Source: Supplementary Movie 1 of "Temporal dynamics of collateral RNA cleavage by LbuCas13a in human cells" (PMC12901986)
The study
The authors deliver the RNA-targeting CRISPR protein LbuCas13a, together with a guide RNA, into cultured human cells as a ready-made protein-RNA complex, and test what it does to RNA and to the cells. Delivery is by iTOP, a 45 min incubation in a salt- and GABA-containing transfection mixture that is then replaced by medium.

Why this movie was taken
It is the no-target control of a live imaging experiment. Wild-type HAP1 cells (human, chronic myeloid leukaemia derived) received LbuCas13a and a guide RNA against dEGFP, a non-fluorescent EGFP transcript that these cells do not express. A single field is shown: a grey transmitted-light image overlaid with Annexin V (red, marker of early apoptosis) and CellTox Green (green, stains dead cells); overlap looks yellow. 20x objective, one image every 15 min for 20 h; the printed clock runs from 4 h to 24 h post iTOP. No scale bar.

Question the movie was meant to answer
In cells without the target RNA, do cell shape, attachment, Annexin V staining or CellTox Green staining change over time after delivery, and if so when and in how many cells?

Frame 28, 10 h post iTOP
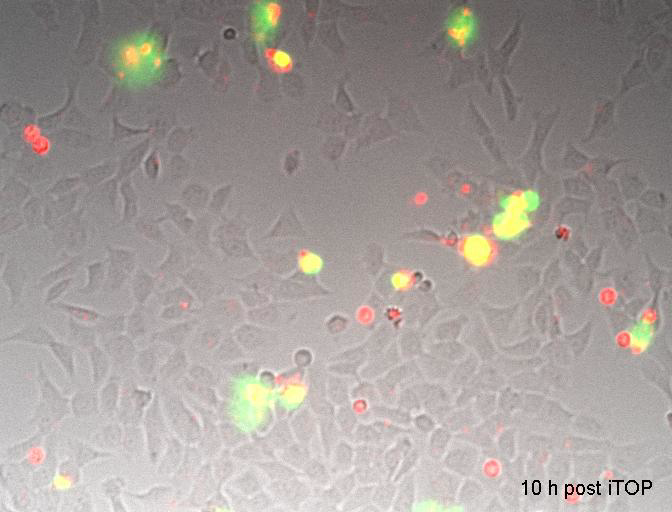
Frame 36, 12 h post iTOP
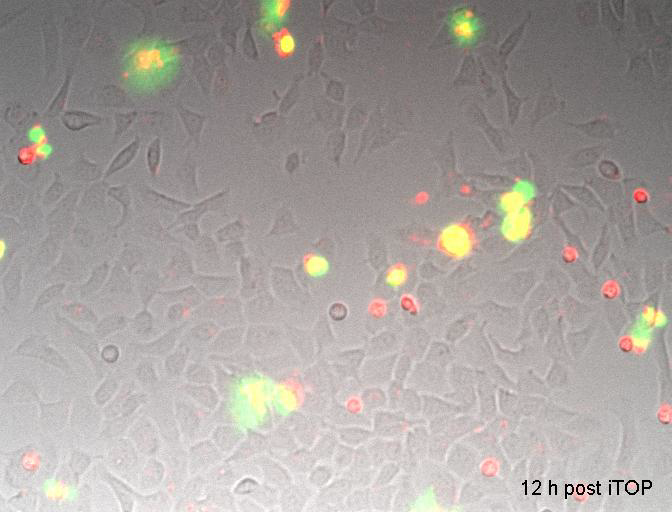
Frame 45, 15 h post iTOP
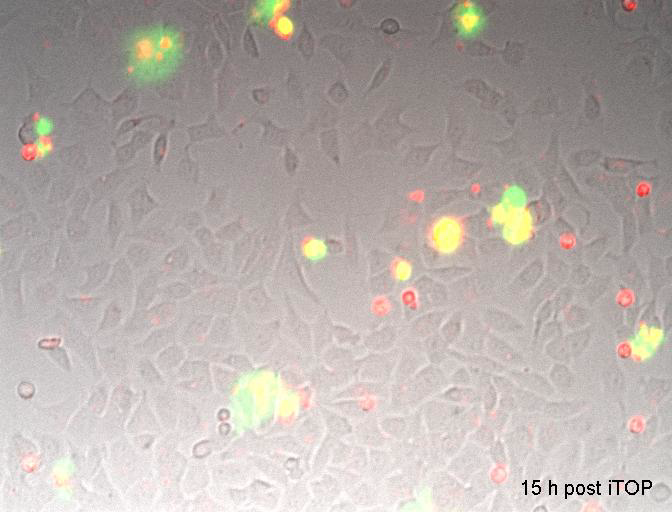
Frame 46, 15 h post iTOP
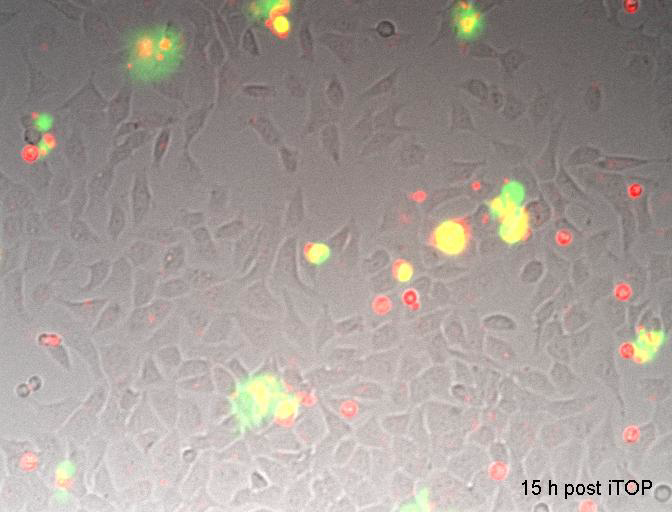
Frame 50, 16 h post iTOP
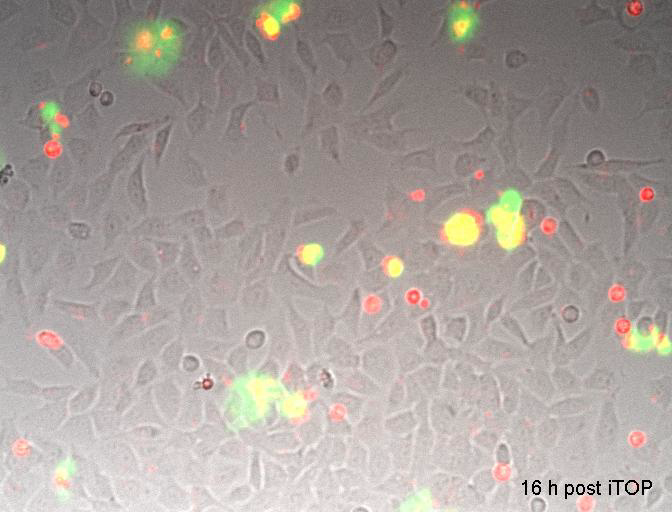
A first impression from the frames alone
Single leaked corpses turn from compact spheres into hazy CellTox patches, while other corpses stay compact. Seen: the lower-left Annexin V sphere that becomes CellTox-positive around frame 28 is a sharp, bright spot at frames 28-30. By frames 35-46 it is a pale, spread CellTox patch with little Annexin V. A second lower-left corpse seems to repeat this from about frame 71 to 77. The large central double-positive bodies stay compact and bright for many hours. Inference: after membrane failure, DNA may either disperse, as decondensed or partly digested chromatin, or stay packed. Some hazy patches already present at 4 h may then be dispersed single corpses and not, as my first note suggested, clumps above focus. The main alternative is a corpse lifting out of focus.

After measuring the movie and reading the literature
Leaky dead cells bulge DNA beside their shells
In most of the nine dying cells that could be followed in this movie, DNA staining that began as a spot inside the Annexin V sphere bulged out as spreading lobes beside it within a few hours, while at least one corpse kept a single round ball, and the change looks graded rather than like two clean classes.

What cannot be tested comes first. The movie is a clipped colour overlay at one focal plane, with no histone or membrane marker and no DNase. It shows where DNA stain lies relative to Annexin V, not whether chromatin is decondensed or outside the membrane.

Within that limit, both named corpses behave as described. The first is a red sphere until frame 27, turns yellow at 28, doubles its green area by frame 36, and becomes two rounded green lobes on a red core. The second turns positive at frame 70; by frame 81 its green patch overlaps Annexin V by 6% and lies 16 px from the red remnant. The pallor is mostly display, because the lower left is brightly lit.

I then followed every whole corpse that could be seen to turn from red to green: nine in this field. By eye, six form clear green-only lobes, two are partial and one, the large central corpse, stays a ball in a red rim. Measured ten frames after leakage, overlap falls below 0.7 in four of nine, or seven of nine when the red threshold is scaled to each corpse. The values form a range, and even the compact corpse enlarges by about half, so 'hazy' and 'compact' are ends of a scale here.

In the target-expressing movie, only one of ten corpses spread clearly by eye and one partly; three or four of ten fall below 0.7. A small apoptotic body there separates fully. The measured difference between the movies is not significant, and the by-eye scoring was unblinded, so no link to Cas13a is claimed either way.

Focus alone does not fit: blurring the first green frame never separates the two colours. But edges do soften over time in one measure, and the sphere used as a focus control fluctuates, so focus may add to the haze. Fragments already inside the corpse drifting apart is the strongest rival, since one corpse splits within 15-45 min and another leaks from one half only.

The likeliest biology is secondary necrosis: an apoptotic corpse loses membrane integrity, its chromatin takes up dye, swells and bulges beside the phosphatidylserine-marked remnant. The hazy patches at 4 h are mostly larger than the spread corpses measured, so that extension is not supported.

The paper plots only object counts (Fig. 3b) and I found no description of corpse shape in the passages, figures and supplements checked. Chromatin expansion after apoptotic fragmentation and SYTOX-visible DNA release are published. This is a familiar event in a new cell line, useful mainly as a caution for two-colour object counting.

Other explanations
1. Focus alone: about 0.07. It cannot separate the colours in the simulation, but edges do soften in one measure.
2. Nuclear fragments or apoptotic bodies already packed in the corpse moving apart, or part of a two-body corpse leaking alone: about 0.18. For: UL splits into balls within 15-45 min; at (361,300) one half leaks while the other stays red. Against: lobes grow after appearing; LL1 starts as one compact spot.
3. Display or clipping as the full cause: about 0.05. For: pallor at lower left, weak red there (pre-leak about 55 against 90-150 elsewhere), and median red rises with green (22 to 64), so some yellow may reflect brightness. Against: separation also appears on darker ground (UL, RL); Annexin V is AV647, spectrally far from CellTox.
4. Live neighbours pulling or engulfing the DNA: about 0.05 as main cause, more as contributor; live cell edges cross LL1 and LL2 patches.
5. DNA digestion: untestable here.

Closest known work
Nearest: PMC10042736 (opened at passages). Tumour cells given Raptinal or ionophore show apoptotic nuclear fragmentation, then nuclear expulsion with a rapid increase in H2B-GFP chromatin area, dependent on Padi4. Same: condensed stage, then expansion, in a part of cells. Differs: histone marker and mechanism tested, other cells and triggers. What is left as new: HAP1 cells, and CellTox moving off the Annexin V remnant in two colours; no new mechanism.
PMC4649531 (opened at passages): amino-acid-starved HeLa cells shrink, swell abruptly and release SYTOX-stained DNA over about 5 h, caspase-dependent. Differs: reported Annexin V-negative.
PMC12401683 (opened at passages): NINJ1 on apoptotic bodies governs stability and content release; related to the leaking bodies, no such two-colour sequence in the passages read.
PMC5630647 and PMC5216131 (not opened, search openings only): secondary necrosis after apoptosis.

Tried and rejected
Integrated CellTox as a test of dispersal: clipped. Two clean classes: not supported, overlap is a range. My earlier statement that movie 2 shows the same behaviour: narrowed, 8 of 10 corpses there stay mostly overlapped by eye. On-target versus control difference: by-eye p=0.02 but measured p=0.16-0.21, so not claimed. Automatic event finding alone: 36 and 42 candidates, many of them moving green objects, so events were picked by eye afterwards, unblinded. Hazy 4 h patches as dispersed single corpses: not supported; five of the large ones measure 1,100-2,500 px and one 801 px, against 500-680 px for LL1, LL2 and RL at their widest, and (257,412) holds several yellow cores; yet compact C reaches 1,376-1,465 px, so size alone does not decide it.

